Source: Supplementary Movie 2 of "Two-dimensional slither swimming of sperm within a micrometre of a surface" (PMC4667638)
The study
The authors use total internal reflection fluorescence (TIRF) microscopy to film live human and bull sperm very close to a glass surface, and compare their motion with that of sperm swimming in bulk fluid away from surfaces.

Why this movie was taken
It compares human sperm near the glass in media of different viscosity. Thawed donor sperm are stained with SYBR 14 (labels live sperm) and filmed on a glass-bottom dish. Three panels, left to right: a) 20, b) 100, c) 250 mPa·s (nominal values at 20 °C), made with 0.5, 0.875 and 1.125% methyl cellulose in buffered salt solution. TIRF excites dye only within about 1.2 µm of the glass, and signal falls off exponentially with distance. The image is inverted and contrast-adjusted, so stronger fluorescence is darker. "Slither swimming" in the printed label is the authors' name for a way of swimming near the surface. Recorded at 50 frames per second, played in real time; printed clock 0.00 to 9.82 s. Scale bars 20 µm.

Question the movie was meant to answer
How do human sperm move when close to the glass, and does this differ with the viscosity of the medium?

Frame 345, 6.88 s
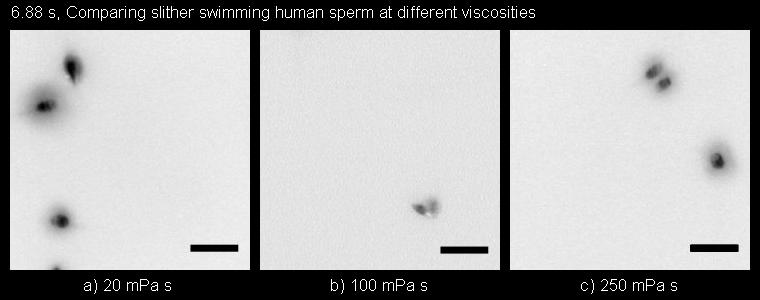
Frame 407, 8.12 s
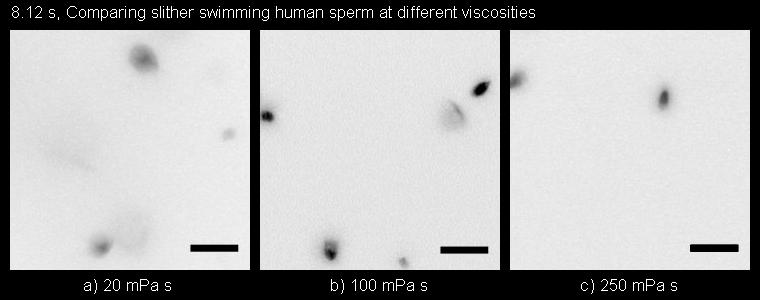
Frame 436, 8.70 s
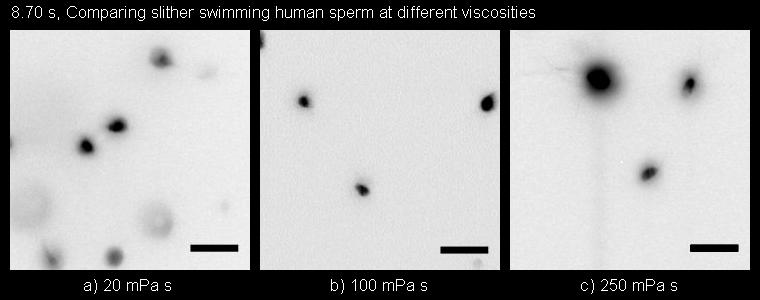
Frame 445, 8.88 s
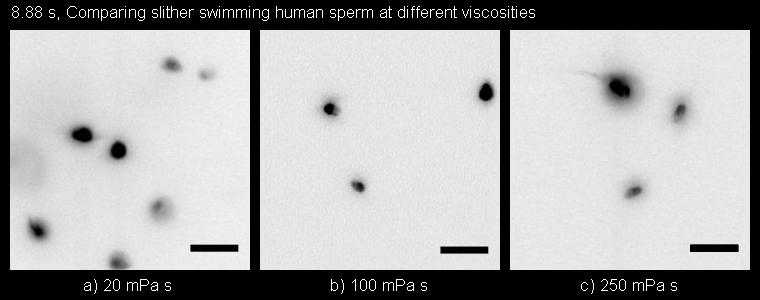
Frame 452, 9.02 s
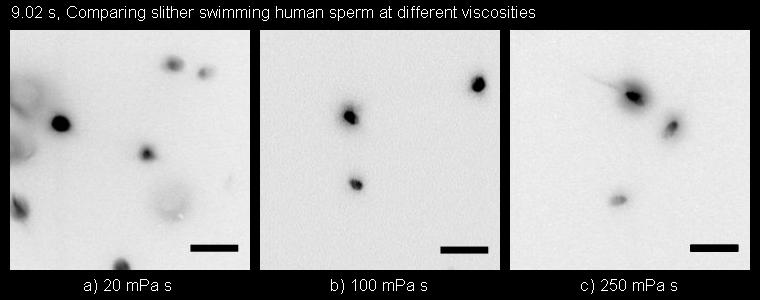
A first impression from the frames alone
A sharp tail at the glass behind a head that is blurred and apparently raised. At frame 379 the head is a broad, ring-like blur, yet a fine line trails sharply from it. By frame 393 a cell on the same course has a narrow, strong head with a faint line behind. If this is one cell (about 80-90 µm/s from its positions), the flagellum was nearer the glass than the head, the reverse of a cell nosing into the wall. At frame 99 another very diffuse disc has a thin sharp line beside it. Known: TIRF signal and sharpness both favour structures near the glass. Inference: the tail may anchor the cell to the surface layer while the head swings out and returns, which would explain why lifted heads keep their speed and come back.

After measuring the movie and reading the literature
Two human sperm lift heads, tails stay low
In films meant to show human sperm gliding flat along glass, two cells clearly (and a third faintly) show the head blurring out of focus for a moment while the start of the tail stays a fine line; most other blurred heads show no tail at all.

The first reader saw a sharp tail beside a blurred head at frame 379. That holds up. Frames 372-387 show one cell on one path, with no splice. Its head is compact at 371-374, swells to a pale disc about 12 µm wide at 378-381, and is compact again by 385-389. A line leaves the disc edge at 376-380 and turns with it; at 377-379 it is 1.5-1.9 µm wide. A human sperm head is about 5 by 3 µm, so the disc is out of focus. If focus is at the glass, the head was above it while the tail base was in it. Just afterwards the tip is sharp and the rear blurred, so the cell rocks.

The same thing is seen in human Movie 4. One cell blurs to a 20 µm disc at frame 272 with its tail line still there, and is compact by 278. From 292 it lifts again; the disc reaches about 26 µm while a dot at the tail base stays compact to 302, and the cell then drifts off as a blur. The line is 1.7-2.3 µm wide in most of these frames but 3.2 µm at 272.

How common is it? Of 24 disc detections in the main movie, one shows a clear line, one in the 100 mPa·s panel a faint one, and 22 none; in Movie 4 one of seven; in the bull movies none of 27, though most of those were merged heads. So this is two clear cells, not a rule for lifted heads.

What is not tested is height and cause. There is no depth measurement. The summed head signal rose from 26,800 to 69,400 as the main head blurred, and discs this wide should be dark in a purely evanescent field, so stray or scattered light must contribute. The proposed anchoring by the tail is not shown: the main line lasts 0.1 s while the head goes on at about 66 µm/s, and the Movie 4 tail base pauses only briefly before the cell leaves. A passing pivot in a three-dimensional beat explains both outcomes without adhesion.

The paper describes a flat mode and names tilting as a possible way off the surface. None of its six figures or four supplementary figures shows these frames. The nearest paper I opened shows flagella staying on and sliding along a wall. What remains is a small observation that fits known three-dimensional sperm motion.

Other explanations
1) Another cell's tail passing below: about 4%. The line starts at the disc edge, turns with it over five frames, no other head is close, and it recurs in Movie 4.
2) Tail adheres and returns the head: about 10%. For: slow dot in Movie 4. Against: it leaves on the second lift; main-case line lasts 0.1 s and moves.
3) Blur from halo, saturation or light scattered by a head touching the glass, not height: about 15% as main cause. For: summed signal rises with blur; signal persists in discs up to 26 µm wide, which a purely evanescent field should not light (decay length 549 nm with the paper's index, 132 nm if the buffer index is 1.335, an assumed value). Against: ring shape, unclipped peaks of 70-159 at 378-381, growth and fading with a sharp line beside it.
4) Whole-field focus drift: about 1%; neighbours stay sharp.
5) Roll of the flat head alone: about 5%; a 12-26 µm disc exceeds a human head (about 5 by 3 µm, established knowledge). Roll may accompany the lift.

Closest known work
Nearest: PMC11092832 (opened, passages): side view of sperm in viscoelastic fluid; a substantial part of the flagellum stays on the wall and slides, with bends about 2 µm normal to it. Same: tail at the wall. Differs: passages read do not describe the head swinging up or the cell leaving. What is left as new: the head-out, tail-base-in-focus frames of two human cells, one ending in departure.
PMC4667638 (source, opened): proposes tilting on departure; does not show it.
PMC4354980 (opened, passages): mouse sperm tether at the base of the head, spin, and release. Differs: tethers lasting seconds, no height.
PMC5134015 (opened, passages): simulation; hyperactivated beat periodically pulls adhering sperm off the surface. Differs: no imaging.
PMC10729817 (opened, passages): human head rotation in 3D, at least 8 µm from glass.
PMC6023239, PMC8249298 (abstracts only): out-of-plane head and flagellar motion by holography.

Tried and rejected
An automatic ridge counter failed its positive control (zero in Movie 4) and its rates are not used; it had flagged a few other human frames (main 20 mPa·s 482; 250 mPa·s 446-449, 489), not accepted as separate cases. The disc detector finds the main case but misses the second Movie 4 lift and takes merged heads as discs, so its counts are rough. A regular cycle in the Movie 4 cell (dips near 260, 272, 282, then the last lift) is too short and partly saturated to claim. A species difference was considered and dropped as weakly tested. Frame 99 is not counted.

